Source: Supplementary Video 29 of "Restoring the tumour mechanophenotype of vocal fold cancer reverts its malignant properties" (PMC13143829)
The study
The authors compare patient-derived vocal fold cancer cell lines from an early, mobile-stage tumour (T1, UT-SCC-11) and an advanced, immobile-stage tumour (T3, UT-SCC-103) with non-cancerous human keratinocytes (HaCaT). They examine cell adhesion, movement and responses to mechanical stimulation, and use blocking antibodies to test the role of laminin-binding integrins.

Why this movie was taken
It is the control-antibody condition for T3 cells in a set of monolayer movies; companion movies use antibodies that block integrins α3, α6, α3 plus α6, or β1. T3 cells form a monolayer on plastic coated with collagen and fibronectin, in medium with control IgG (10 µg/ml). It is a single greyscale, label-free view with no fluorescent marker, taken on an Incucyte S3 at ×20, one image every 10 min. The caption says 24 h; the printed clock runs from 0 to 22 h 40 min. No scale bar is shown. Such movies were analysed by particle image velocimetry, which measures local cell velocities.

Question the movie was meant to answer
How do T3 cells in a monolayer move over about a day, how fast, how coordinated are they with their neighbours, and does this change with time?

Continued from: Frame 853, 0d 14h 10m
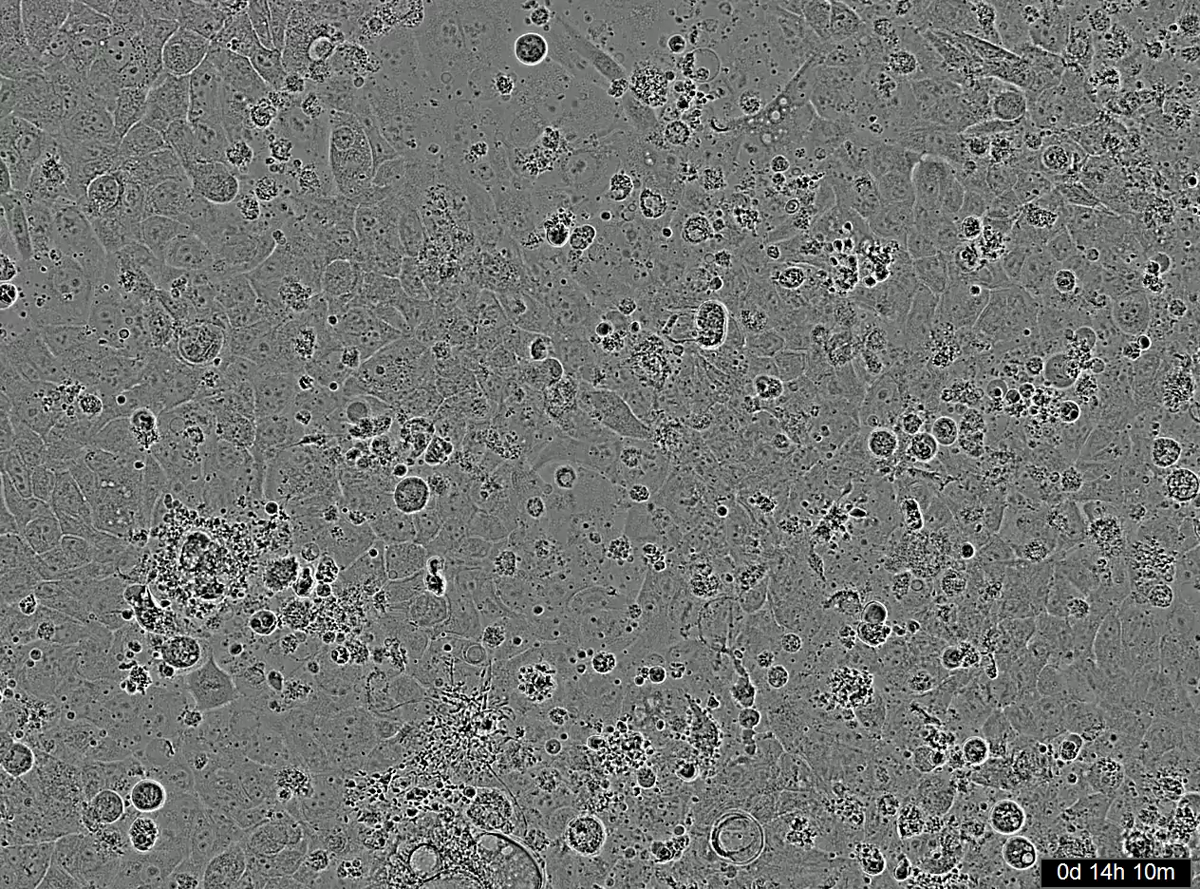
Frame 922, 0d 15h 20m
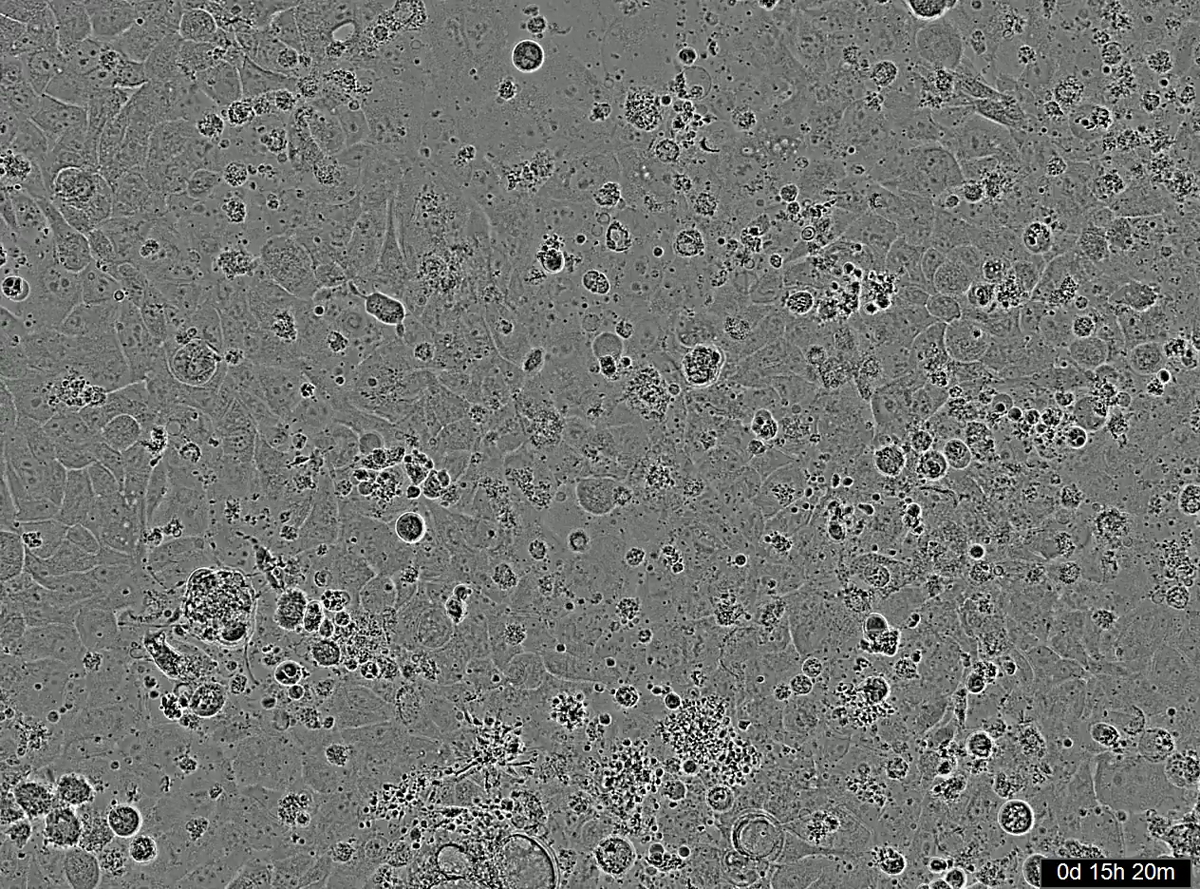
A T3 cell now contracts beneath the giant's granular halo, so that halo is not merely loosening debris. It turns spiky by 14h40, draws in along radial strands by 15h00, and is a sharp-edged, lobed, rounded body by 15h20. A spread cell, either the giant itself respread beneath its blebs or a neighbour, probably pulled surface fragments inward as actomyosin shortened it, leaving retraction fibres at old adhesions.

The cornered polygon just below probably divided: it is two angular bodies meeting at a point by 14h30, and these have flattened into the layer by 15h00. The beaded spindle in the lower middle also recovers, reappearing as spindle-shaped bodies by 14h30 that flatten by 14h40. In the lower-left corner, a broad cell gathers into a large polygon by 14h40, holds until 15h10, then is abruptly several rough-surfaced bodies, three of similar size, at 15h20. That fits a multipolar division better than fragmentation, but respreading would be the test.

Most of the sheet still drifts toward the lower edge, by up to about two thirds of a compact-cell width in the upper right and lower left, while the upper left slides left instead. Motion is therefore broadly shared but not uniform.

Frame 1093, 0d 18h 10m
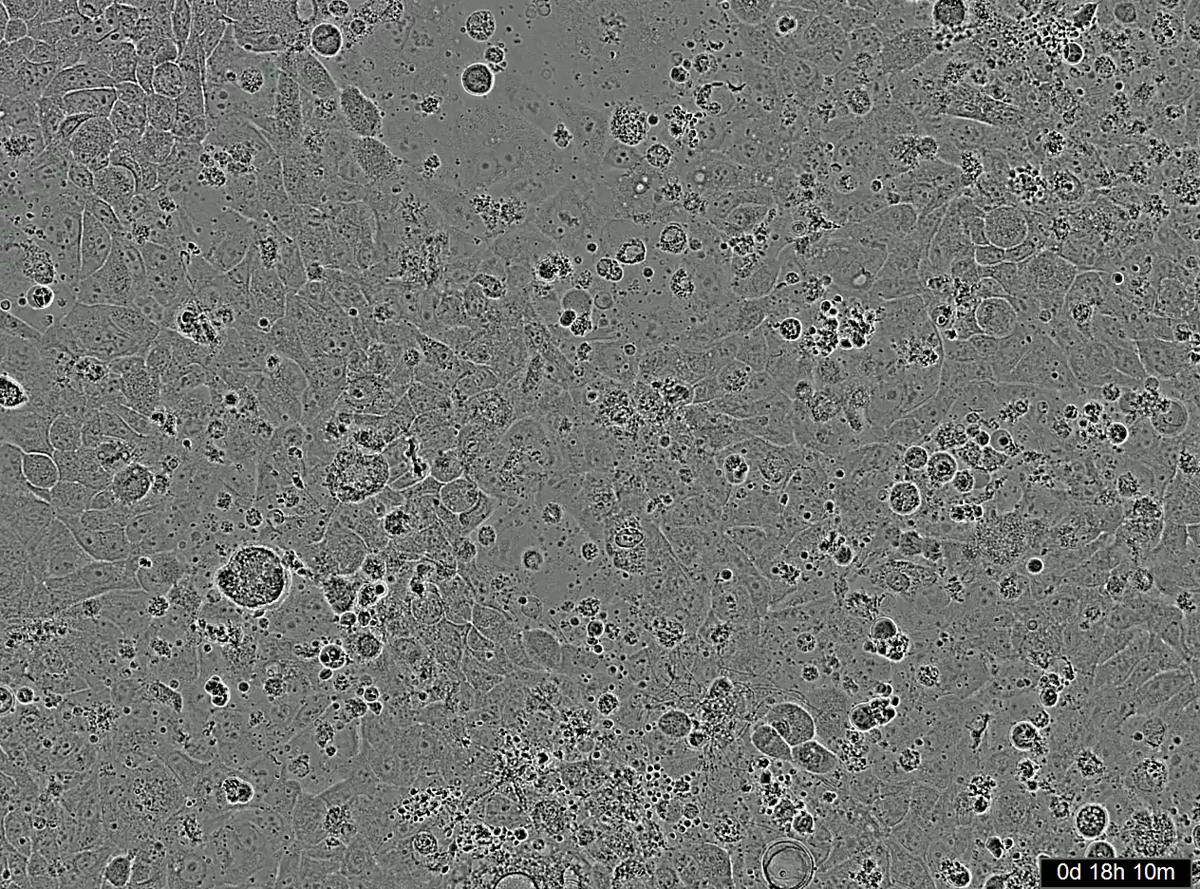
Cells in the upper left of the T3 sheet are compacting into tight polygons with increasingly sharp borders, probably because crowding and junctional actomyosin make them taller; growth from divisions or convergent flow could contribute. In the lower-left corner, the bodies from the broad cell flatten into adjoining cells by 15h50–16h10, which supports a multipolar division.

The former giant keeps a sharp outline through 18h10, with dense lobes at its margin until about 17h00 before smoothing. If it is the same cell, it neither cleaved nor respread after blebbing. Stalled mitosis, failed re-adhesion or a dead remnant all fit.

In the lower middle, three smooth bodies appear together between 17h40 and 18h10, suggesting tripolar division, although three neighbours rounding could look alike. Farther left, the sphere below the debris cluster becomes ragged around 17h10 and probably dies, while another cell rounds beneath that debris by 18h10.

The shared downward drift has ended. The former giant moves right and upward, the upper-middle sphere left and downward, the lower ring right and downward, and the upper-left cells upward. These unequal directions show regional flow rather than sheet-wide coordination.

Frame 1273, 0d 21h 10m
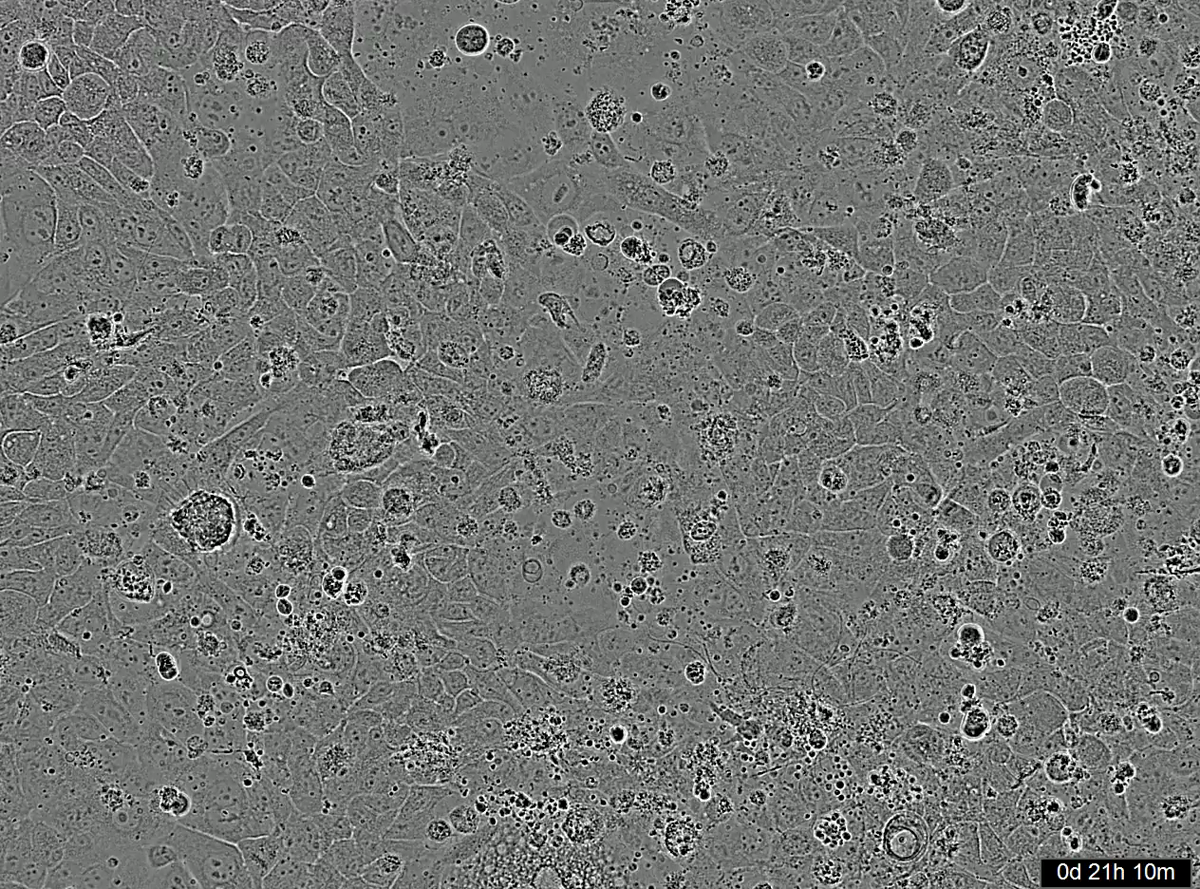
The T3 sheet keeps turning cells over while its two sides pull apart. In the lower middle, the three smooth bodies become three smaller spheres beside one large body by 18h40, then about four or five spheres by 19h10, and are no longer distinct by 19h40. This weakens the tripolar-division idea: neighbouring cells probably rounded and divided in succession, then respread, although loss from the layer is possible. On the left, a compact polygon becomes two rounded bodies by 20h40 and has flattened by 21h10, best explained by cytokinesis.

The former giant stays contracted but turns angular by 20h10–20h40, and fine lines radiate from it by 21h10, probably retraction fibres or layer wrinkled by its pull. Its form does not settle whether it lives: a cell under steady cortical tension and a dead body still stuck to the sheet could both look like this.

The giant moves up and left by over a compact-cell width, while lower-right cells and debris move right by about two. Sharp polygonal borders now spread beyond the upper left to much of both sides. The divergence looks like more persistent regional flow, probably stretching the thin cells between.

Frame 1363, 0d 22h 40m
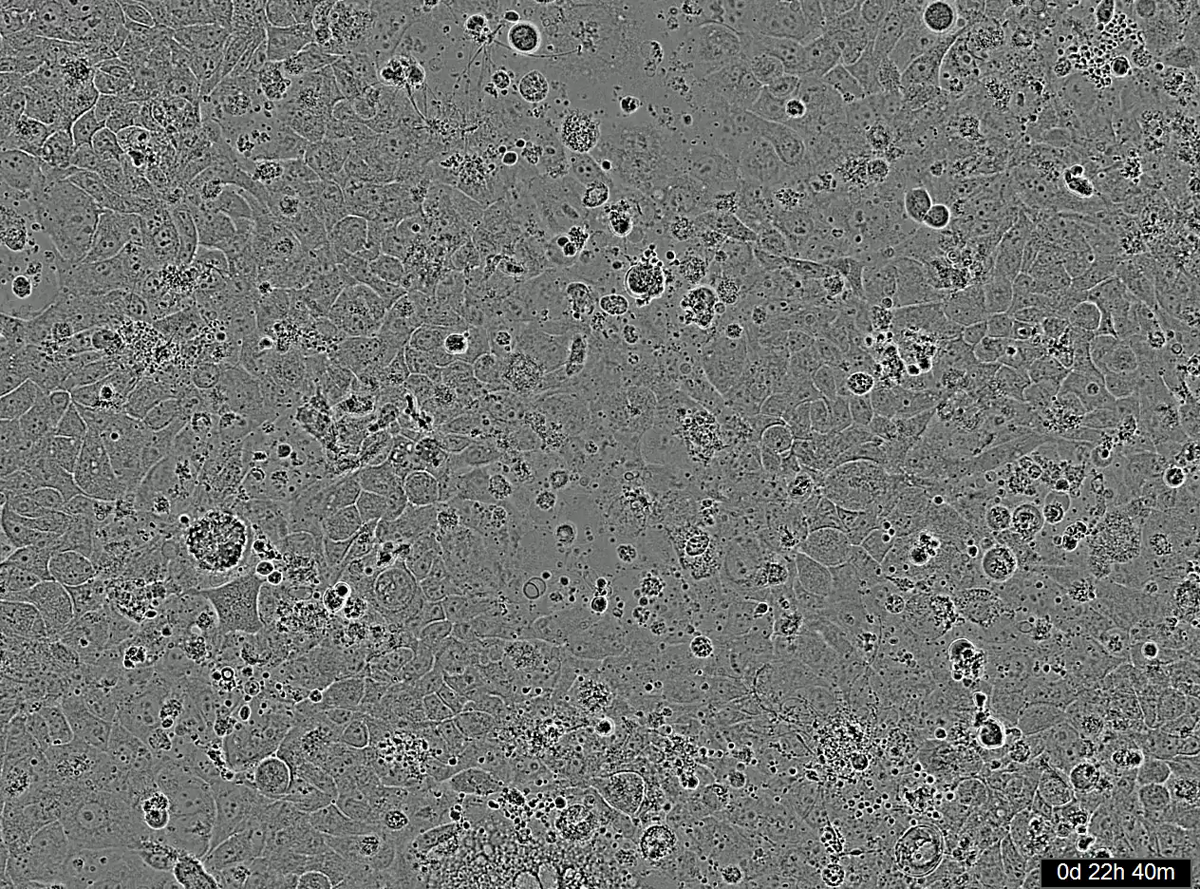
The T3 sheet ends the recording still dividing, contracting and rearranging, with no sign of a uniform, settled layer. At mid-field a cell draws in to a teardrop by 21h50, is a close pair by 22h10 and has merged into the layer by 22h40, best read as division with quick renewal of adhesion. On the upper right a smooth sphere formed by 21h40 is two touching spheres by 22h40.

Other cells release instead. A debris-covered patch in the upper middle turns spiky by 22h10 and is a sharp-edged round body by 22h40, probably a cell beneath whose actomyosin gathered the fragments inward.

The former giant now moves right and downward, reversing course, and lower-right cells shift by only about half a compact-cell width. The divergence of the two sides, though it lasted about three hours, was therefore temporary. A shared downward shift may be stage offset, but the upper-middle spheres also diverge sideways. Motion thus remains regional and changeable, even though cell borders are now sharper over most of the sheet except the upper middle; velocity mapping must separate migration from rounding and drifting debris.

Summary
These T3 carcinoma cells form an uneven epithelial sheet in which adhesion, contraction, division and death constantly compete. Presumably integrins anchor the cells and actomyosin pulls against them, while junctions pass force locally; none of these molecules is labelled. At 0h, compact cells lie among thin, spread and vacuolated giants, and compact cells are exchanging neighbours by 2h50. Individual cells round throughout. Many divide and flatten again within 20–40 minutes, as at 8h00–8h40 and 13h00–13h20, often with rough, blebbing surfaces, so ragged outlines alone do not prove death; others clearly fragment, as at 8h50 and 12h10. Spread area does not secure anchorage: one giant collapses by 6h20 and splits into several bodies by 7h50–8h00, and the vacuolated giant rounds by 11h50 and blebs at 13h20, its later fate uncertain. The clear gap beside it at 10h10 is occupied by compact cells by 14h10. Patches usually drift together for an hour or so and then turn, but from about 11h to 15h most of the sheet drifts the same way. Borders sharpen in the upper left by 16h30 and over much of both sides by 19h30–22h40, while the upper middle stays thin.

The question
The movie answers this partly. T3 cells in the monolayer are fluid but poorly persistent. Block-by-block displacement mapping gives typical net movement of about 0.3–0.6 compact-cell width per hour, with the fastest patches near 1; this is uncalibrated and includes debris and shape change. Directional memory is short: the correlation of velocity with itself falls to about a quarter after 30 minutes and nearly zero after two hours. Coordination is also short-ranged, reaching only a few cell widths, and distant patches converge (9h20–10h10) or diverge (18h10–21h10). It does change with time: for much of the movie directions nearly cancel, but from 11h to 15h about two thirds to four fifths of the sheet moves toward the lower edge, with uneven speeds that favour collective flow over stage drift alone. Speed shows no steady trend; it rises at 10–14h and again at 19–20h, then returns near its early value. Packing tightens without visible arrest.

By the same measure, the T1 control-antibody movie streams almost as one sheet throughout, two to four times as fast, and the HaCaT control is highly aligned but slows almost to a stop. T3 is thus the slowest and least coordinated of the three early on, yet it does not arrest. In one T3 β1-blocking movie, net speed is similar, with more shared drift. These are single movies and stage motion is not excluded, so integrin dependence needs replicates.

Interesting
First, several vacuole-bearing or very large cells apparently divide, some into more than two bodies that respread (vacuolated cell at 10h40–12h00; collapsed giant at 7h50–8h40; broad cell in the lower-left corner at 15h10–16h10). Giants could be a polyploid source of genetically varied daughters; multipolar mitoses in other cancer cells have been proposed to generate such diversity (PMC2289843). Confidence is good for two-way division and moderate for multipolar. Live DNA and tubulin reporters, with lineage tracking and ploidy measurement, would test this.

Second, some round bodies seem to enclose another, most clearly a sphere with a crescent on the left at 10h10, which breaks up by 10h50. This could be cell-in-cell invasion (entosis) or engulfment of dead neighbours. In other epithelial and cancer cells, mitotic rounding and loss of adhesion can trigger entosis, and ROCK inhibition suppresses it (PMC5505699), so the frequent rounding here is suggestive. Confidence is low, since overlap or a vacuole could look alike. Two-colour mixed cultures imaged in three dimensions, with ROCK inhibition, would distinguish these.

Third, compact domains grow sharper borders while a thin area persists between them (14h10, 22h40). The sheet may separate into crowded, contractile and stretched regions. Confidence is high for the pattern and low for the mechanism. E-cadherin and phospho-myosin staining, traction mapping and local density measurements could test it.

